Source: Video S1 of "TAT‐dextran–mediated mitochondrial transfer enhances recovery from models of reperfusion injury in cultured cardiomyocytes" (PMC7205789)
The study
The authors add isolated mitochondria to cultured cells, with or without a TAT-dextran coating, and test the effect after oxidative stress. They also compare adding isolated mitochondria with culturing damaged cells beside healthy donor cells.

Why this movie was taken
It belongs to a set of time-lapse recordings of mitochondrial transfer conditions. Human endometrial gland-derived mesenchymal cells (EMCs) carry mitochondria-targeted GFP (green) and were damaged with hydrogen peroxide (3 h in the figure legend, 6 h in the methods). Mesenchymal cells (MSCs), the undamaged donors, carry mitochondria-targeted DsRed (red/orange). Blue marks what look like nuclei; the dye is not stated. Fluorescence is overlaid on a transmitted-light image; single panel. The printed clock runs from 0 to 22.5 h of a 24 h recording, 30 min per frame. Scale bar 125 µm. The file has no descriptive caption; it is unsure whether mitochondrial DNA (used as a danger signal, DAMP) was added here.

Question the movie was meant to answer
What happens over about a day to the shape, contacts and survival of the green-labelled and red-labelled cells?

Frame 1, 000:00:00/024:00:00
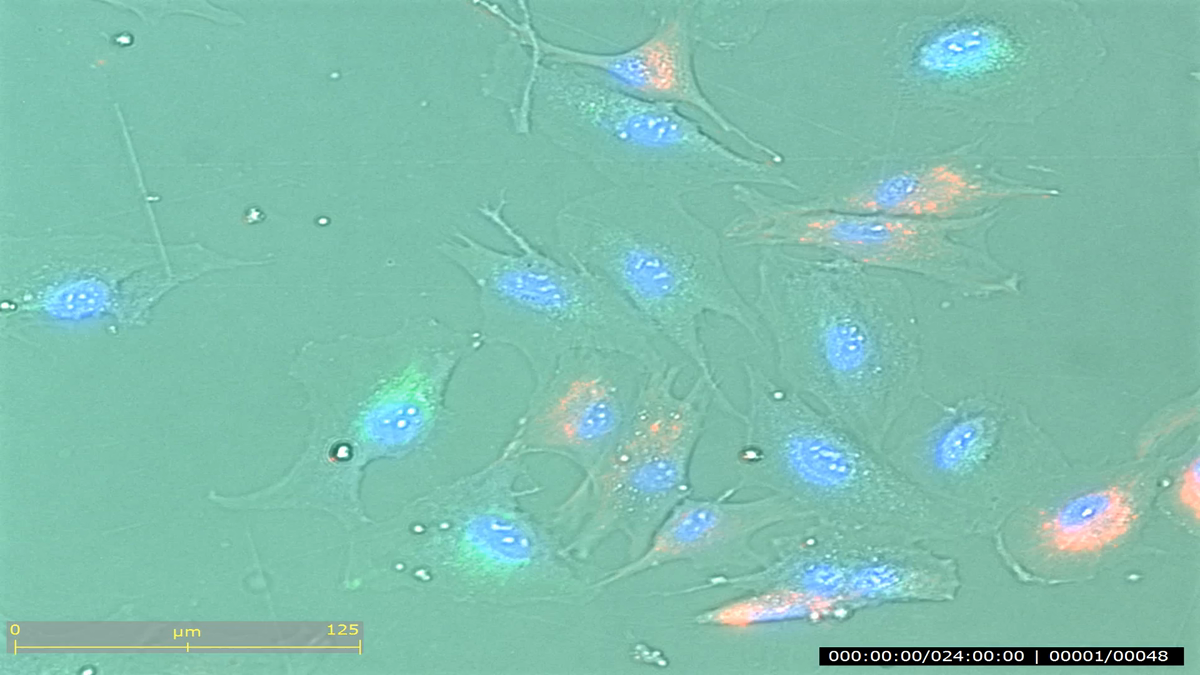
This is a co-culture of two adherent mesenchymal cell types: endometrial EMCs carrying mitochondria-targeted GFP, injured beforehand with hydrogen peroxide, and undamaged MSC donors carrying mitochondria-targeted DsRed. Peroxide oxidises lipids, proteins and DNA and impairs respiration, so an injured cell may recover, stop dividing or die. In other mesenchymal systems, donors pass mitochondria to stressed neighbours through tunnelling nanotubes or shed vesicles. The experiment asks whether contact with donors changes the fate of the damaged cells.

At the start, nearly all the cells are still attached and spread, with broad thin lamellae or tapering processes and oval nuclei containing distinct, probably nucleolar, spots. None of the labelled cells is clearly rounded, blebbing or condensed, so the peroxide has not yet caused overt death here. The DsRed mitochondria cluster beside the donor nuclei and extend into the cytoplasm as granules or short threads. GFP is clear around the nucleus in only a few cells and faint in many, which could reflect uneven expression or damage, so some identities are uncertain. Several donors already lie against weakly labelled cells, and one elongated donor flanks what is either a binucleate cell or two overlapping ones. Contact is therefore available, but no cell convincingly contains both reporters.

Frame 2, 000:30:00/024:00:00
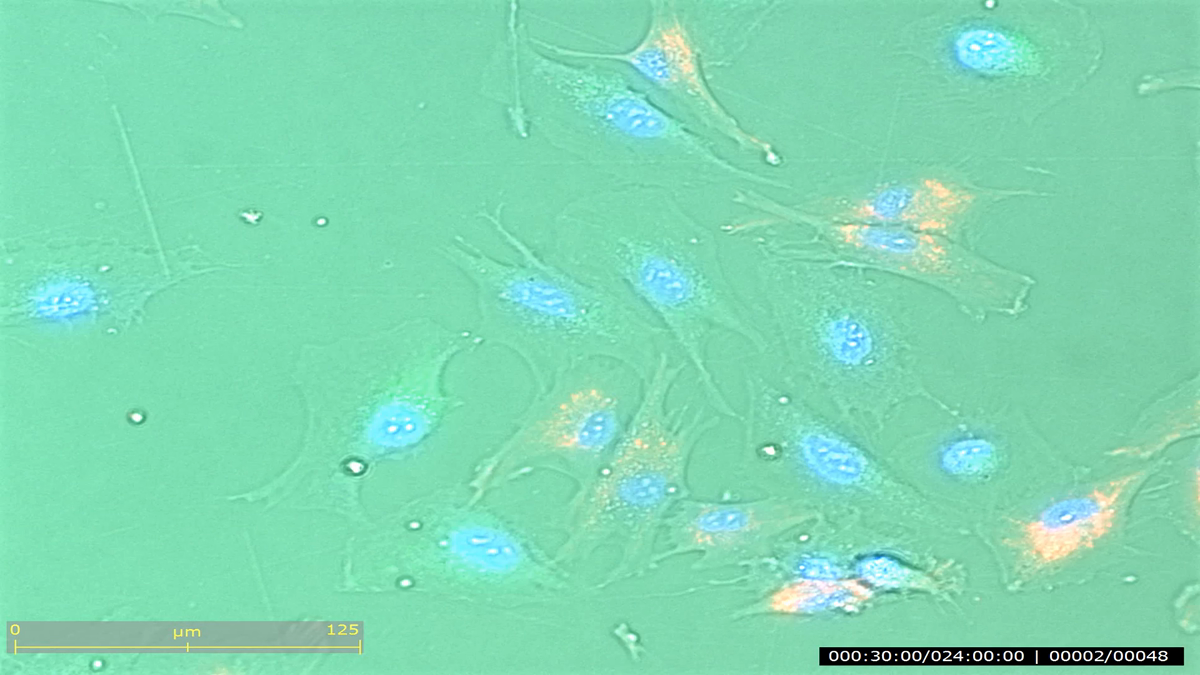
One cell beside the elongated donor has begun to pull in and thicken, the first clear shape change that could signal injury. Its nucleus now sits in a compact, raised body with a dark refractile rim, and its broad lamella has shrunk to a ragged fringe. Actomyosin contraction combined with loss of adhesion probably drives this. Early death, reversible retraction and pre-mitotic rounding all remain possible, because the nucleus has not fragmented. The neighbouring nucleus stays flatter and is now better separated, which favours two overlapping cells over a binucleate one. The donor beside them has shortened too, and its DsRed mitochondria overlap the pair, so that is not evidence of transfer.

Other donors are actively migrating: one of the upper pair moved its nucleus about 10 µm behind a widening, ruffled front, and the rightmost complete donor has polarised, with mitochondria entering a new process. Most GFP-lineage cells remain spread. The whole background brightened, so GFP levels cannot be compared.

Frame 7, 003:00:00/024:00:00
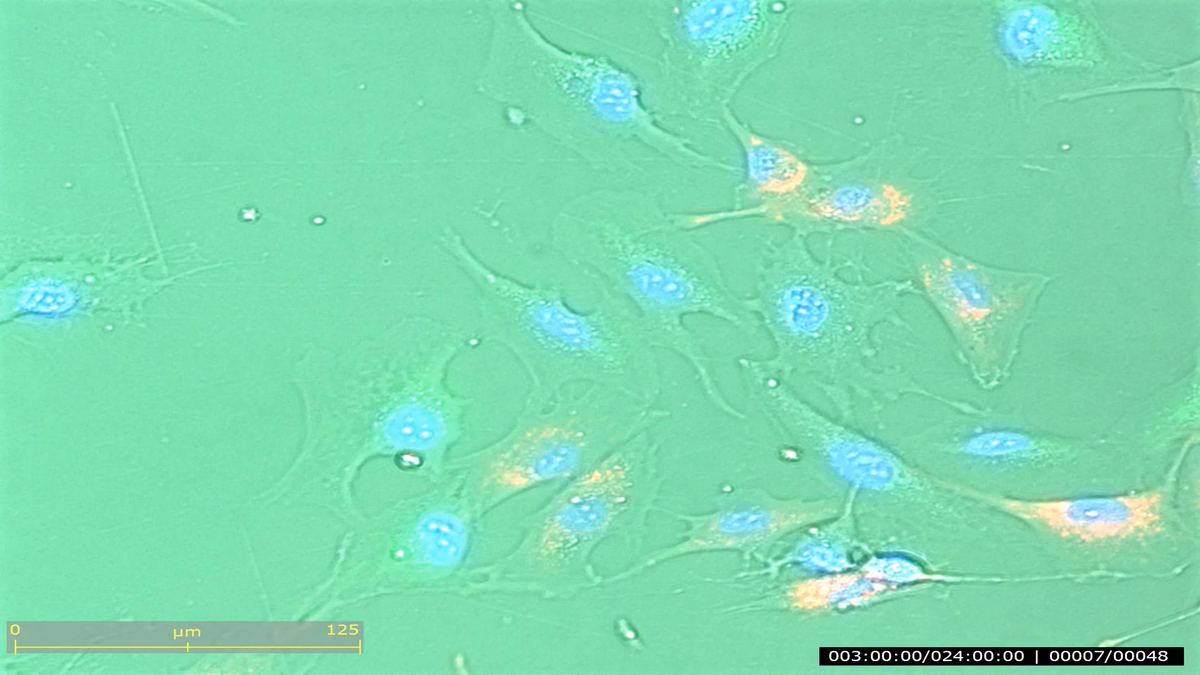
The co-culture is rearranging rather than dying: the donors are migrating and exchanging partners, while several GFP-lineage cells change shape. The upper donor slid along its EMC neighbour, retracted its long tail and was briefly compact at 2 h, then respread against another DsRed donor, its nucleus having moved about 50 µm. Compaction can therefore be a reversible step in migration, probably adhesion release followed by actomyosin contraction. The original donor pair separated as its lower member advanced behind a broad lamella. The rightmost donor turned and now reaches the tip of a spread GFP-lineage cell, a new contact but not evidence of transfer.

The injured-looking cell stays compact, yet its nucleus is intact and it has extended a long thin process. No division after 2.5 h makes pre-mitotic rounding less likely; persistent stress remains plausible. Its neighbour, and a GFP-lineage cell nearby, have withdrawn lamella into branched processes, which could be stress or ordinary motility. No followed cell has clearly died or acquired both reporters.

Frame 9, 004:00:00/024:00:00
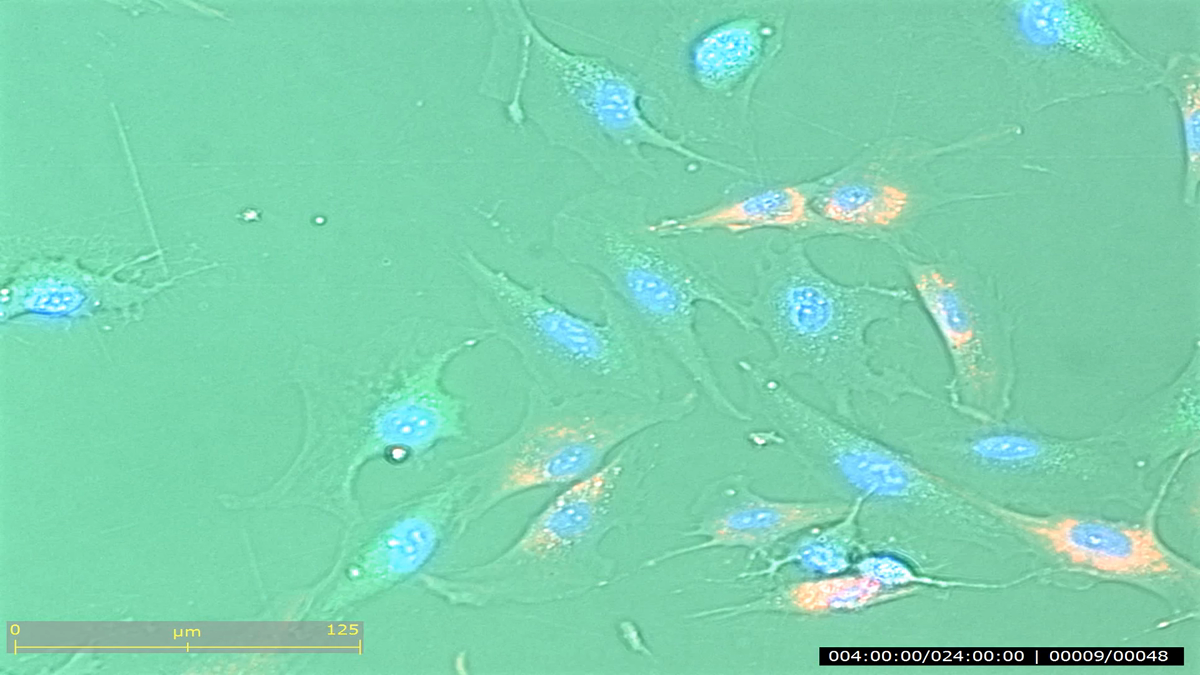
The donors keep migrating and swapping contacts, while the GFP-lineage cells change shape more slowly and none clearly dies. The triangular donor has become a spindle: within 30 minutes it withdrew one broad corner, leaving fine strands that are probably retraction fibres, while its opposite end advanced about 13 µm to the edge of a GFP-lineage cell. Its DsRed mitochondria remain mostly around the nucleus, with sparse granules toward the new contact. In the upper pair, one donor released the EMC above, briefly shortened, then elongated in line with its DsRed partner, as expected when adhesions fail at one end and protrusion resumes at another. The rightmost donor still reaches its GFP-lineage neighbour through a tapering process, but DsRed there could simply lie inside that process.

The topmost EMC has newly contracted into a compact oval with a thin residual lamella and an intact nucleus; stress, retraction or early mitotic rounding could explain this. The earlier compact cell is unchanged, favouring a sustained contracted state over rapid death.

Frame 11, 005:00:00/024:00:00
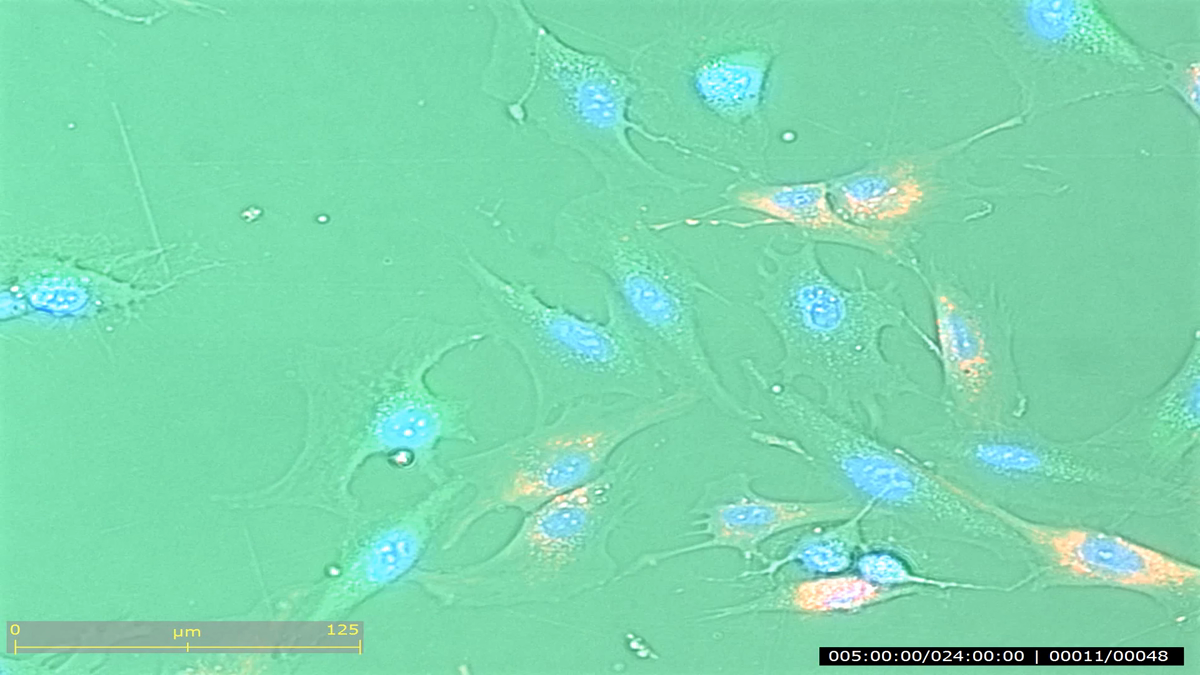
The upper donor pair is migrating away from its old tail, and the trailing donor is leaving DsRed-bearing material outside its cell body. In the first half hour its broad tail narrowed. It then withdrew quickly, the nucleus advancing about 12 µm, leaving a beaded thread some 40 µm long that ends near a GFP-lineage cell. The beads are probably mitochondria or cytoplasm trapped in a retraction fibre whose tip is still attached. Such remnants could supply mitochondria to neighbours, but no uptake is visible. At the front, the pair's lamella has spread toward the spindle donor, which is itself moving off.

The topmost EMC has become angular without dividing, making mitotic rounding less likely and partial respreading possible. The compact cell persists, its neighbour is now rounder, and the adjoining donor has drawn in its processes, so contraction is not restricted to peroxide-treated cells. All three remain attached, with no clear nuclear fragmentation or blebbing.

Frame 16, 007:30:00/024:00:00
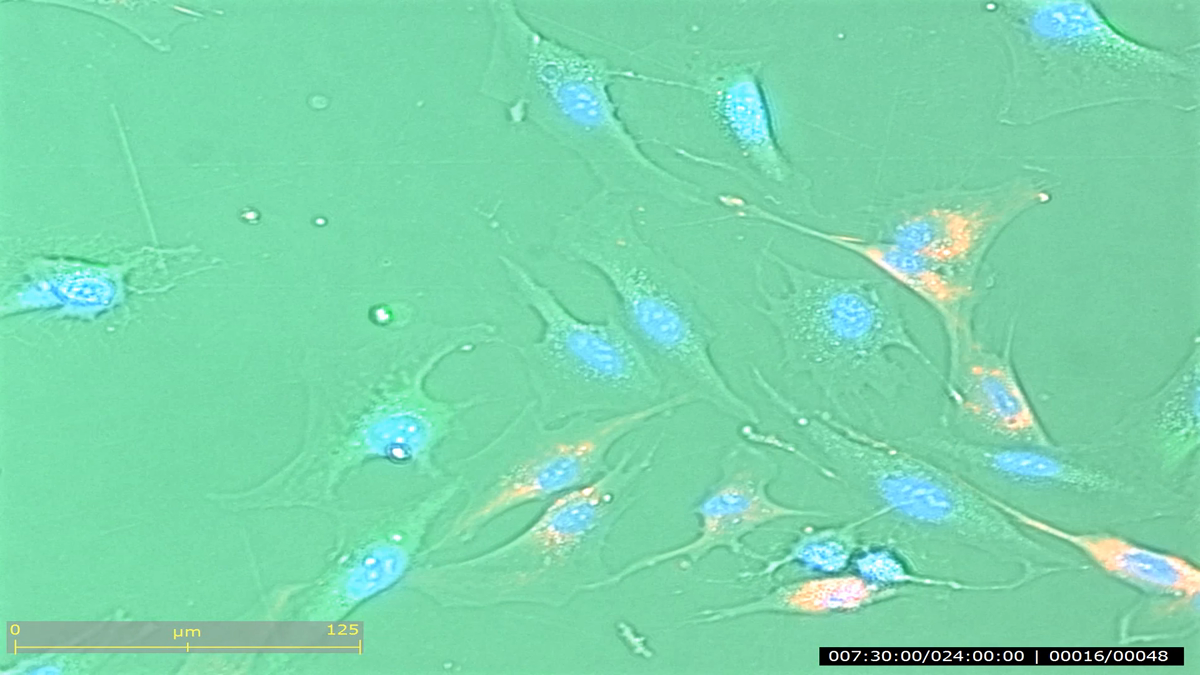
The donors are re-forming contacts after retracting, and one GFP-lineage cell has recovered from contraction. The topmost EMC has stretched from its angular form into a tapered spindle with an intact nucleus, without dividing. This makes mitotic rounding unlikely and shows its earlier contraction was reversible, not a commitment to death.

In the upper pair, the trailing donor's nucleus advanced about 45 µm until it overlapped its partner's. By 6 h its old beaded tail had thinned to scattered DsRed-bearing remnants. From 6.5 h it sent out a new process that reached the upper EMC's extension by 7 h, its tip swollen. DsRed lies within this process, but none is convincingly inside the EMC.

The spindle donor shortened by 6 h, then protruded back toward the pair, and by 7.5 h a tapering arm from the pair met it. A living GFP-lineage EMC on its other side is joined to it as well: a thin straight process now runs from the EMC's body to a bright tip at the donor's margin. The EMC already touched this donor hours ago, so the process is probably a stretched remnant of that contact, and no DsRed is seen in it. The compact cell remains attached and contracted, without clear fragmentation.

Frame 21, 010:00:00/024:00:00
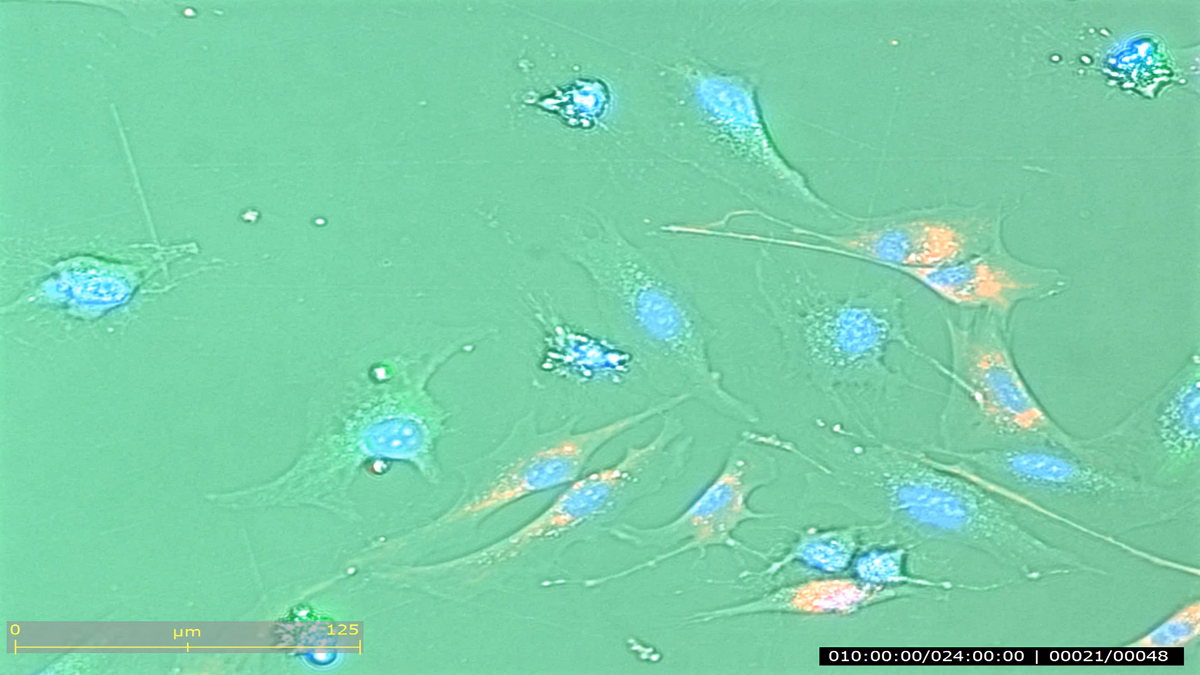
Several GFP-lineage cells have now begun to die, each abruptly: the first convincing loss in this movie. The upper EMC collapsed by 8 h, the one at the upper edge by 8.5 h, and a lower one narrowed at 9 h and collapsed by 9.5 h. Most were well spread half an hour earlier, then shrank into bleb-covered remnants that have not respread. One of the central pair has just collapsed the same way at 10 h, too recently to know whether it can respread. The pattern suggests apoptosis, in which caspase-activated ROCK drives actomyosin contraction and blebbing (PMC8087448), probably as delayed peroxide damage; no caspase marker confirms it.

Contact did not guarantee rescue, since the upper EMC had met a donor process at 7 h. The long-compacted cells survive, so early contraction did not predict death. No donor in view has died, arguing against general culture failure. The upper donors have joined the spindle donor through a broad lamella. The rightmost donor's body has moved out of view, trailing a DsRed-bearing tail over 100 µm long across a living GFP-lineage cell, while another donor occupies the corner below it. Overlap there is not uptake.

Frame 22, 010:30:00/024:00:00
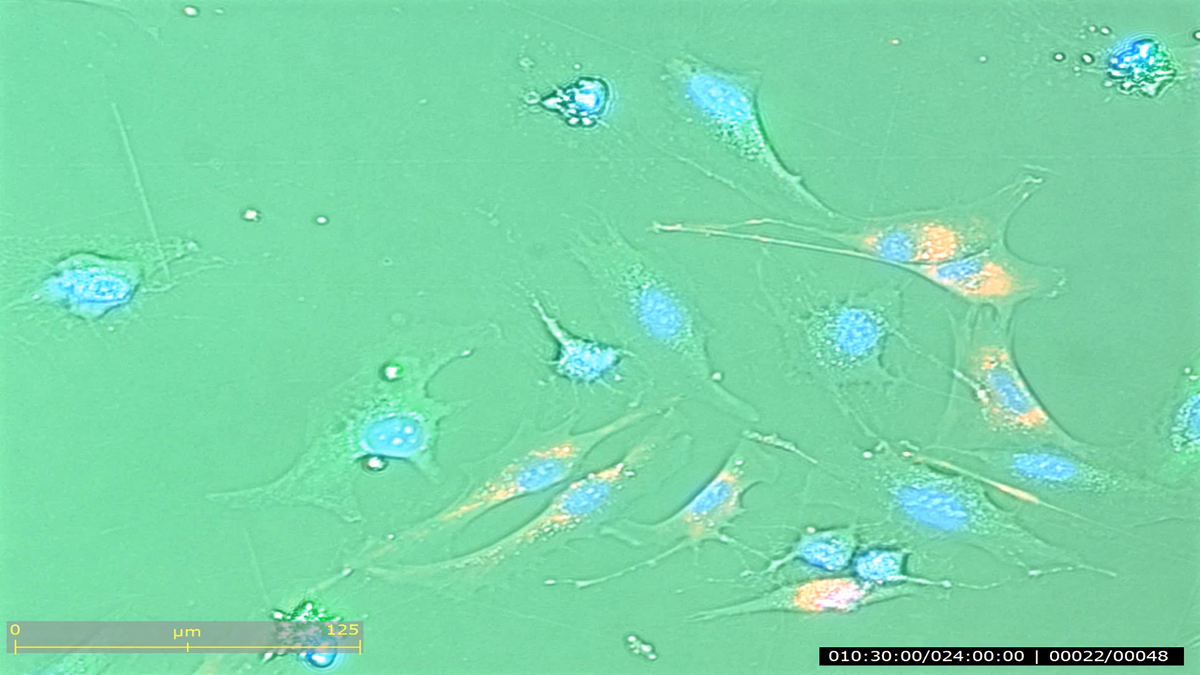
The rightmost donor has left part of its trailing tail behind, so DsRed-bearing cytoplasm now lies apart from any visible donor body. The donor's body was already out of view at 10 h, but its tail still ran continuously after it. Since then the tail has shrunk to a segment of about 50 µm beside two living GFP-lineage cells, swollen at the end toward the departed donor, where it tapers into a fine strand. Migration probably stretched the tail until it broke while its far tip stayed stuck, and the cytoplasm then recoiled into the swelling. A very thin remaining link can't be excluded. The fragment could offer mitochondria to its neighbours, but no uptake is visible.

The collapsed central GFP-lineage cell has lost most of its blebs and now has a smoother body with a tapered process. Blebbing can therefore be reversible, at least for a time, though this cell's survival is uncertain. The other collapsed cells remain blebbed and have not respread. The upper donors have extended a new pointed protrusion.

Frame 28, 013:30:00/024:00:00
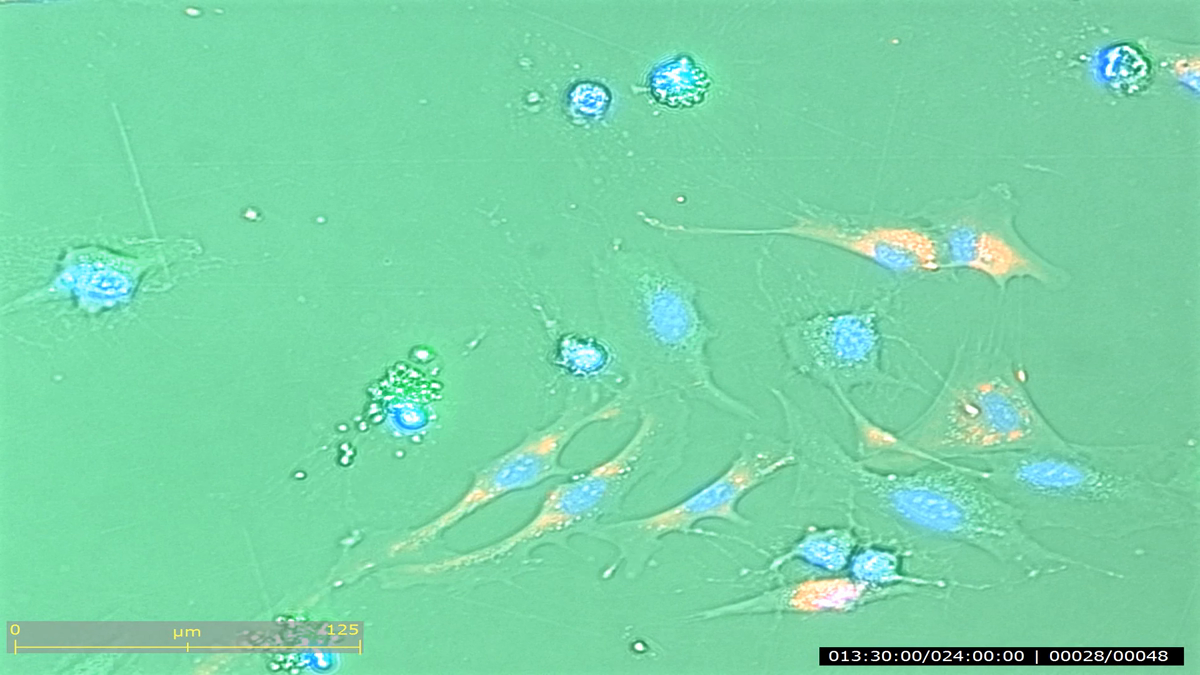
GFP-lineage cells keep dying one at a time while the visible donors survive. The broad cell left of the central donors was well spread at 12 h but a cluster of blebs by 12.5 h. The tapered EMC above the upper donors, apparently the one that recovered from contraction, was elongated at 13 h and rounded and blebbed by 13.5 h. Its tip had lain against the donors for hours, so contact again gave no assured protection, nor did earlier recovery. Such staggered, abrupt losses fit cells crossing an apoptotic threshold individually, probably from delayed peroxide damage. The partly recovered central cell withdrew its process and rounded again, so its recovery did not hold.

The spindle donor lost its broad link to the upper pair between 12.5 and 13 h, then spread out, its DsRed mitochondria scattered around the nucleus. The detached DsRed-bearing fragment drew into a three-armed body, suggesting residual contractility or pulling at its attachments; uptake remains unseen.

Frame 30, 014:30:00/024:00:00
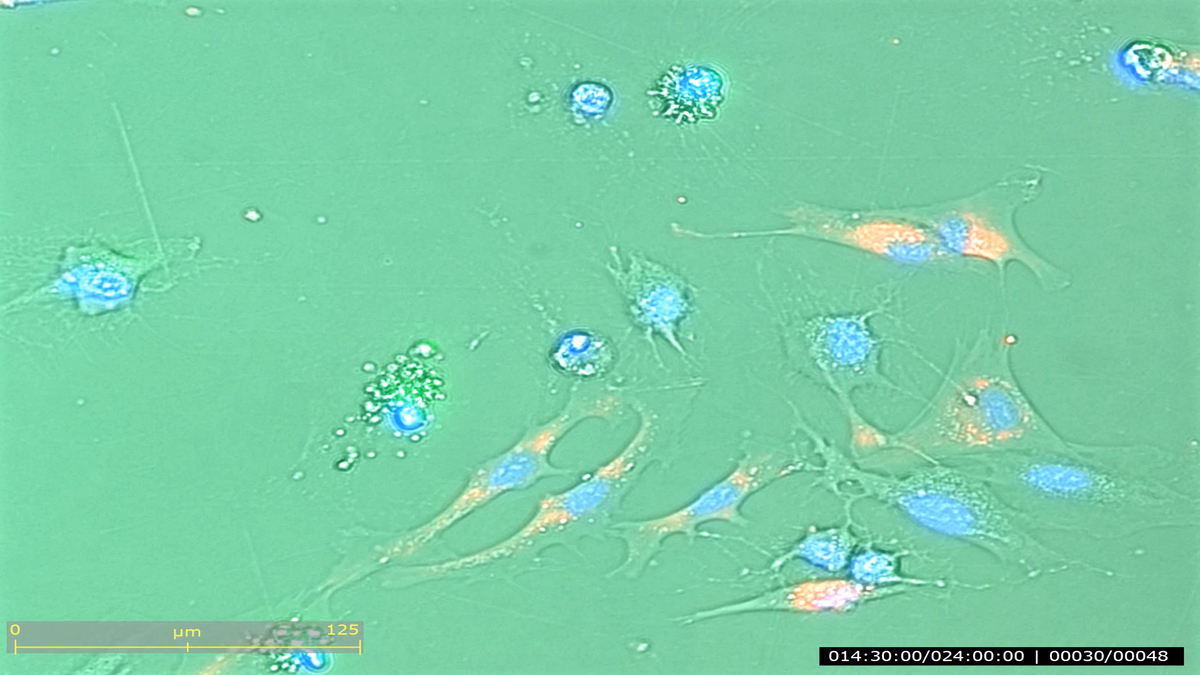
Another GFP-lineage cell, just above the paired central donors, has contracted, but it hasn't yet collapsed the way its neighbours did. It was spread with a long tapered arm at 13.5 h. By 14 h it had withdrawn that arm into a thicker body, and it now bears short spikes, probably retraction fibres at surviving adhesions. Its nucleus is intact and it shows no blebs, so it may be stressed or simply retracting; earlier cells went both ways. The rounded central cell beside it looks closer to death: its body has smoothed and its nuclear signal has condensed into a smaller, brighter mass, as expected in late apoptosis.

The upper donors remain healthy. The trailing one drew its tail in by about 10 µm and moved its nucleus toward its partner, while their shared lamella widened. Near the upper edge, a blebbed remnant now abuts a DsRed-bearing cell; whether it is being pulled or engulfed isn't clear.

The detached DsRed-bearing fragment now sits at the end of an arm that runs to the body of a living, narrowing GFP-lineage EMC. The arm could be the cell's own process or the fragment's, and this is the closest approach to delivery so far, yet no DsRed appears around that cell's nucleus.

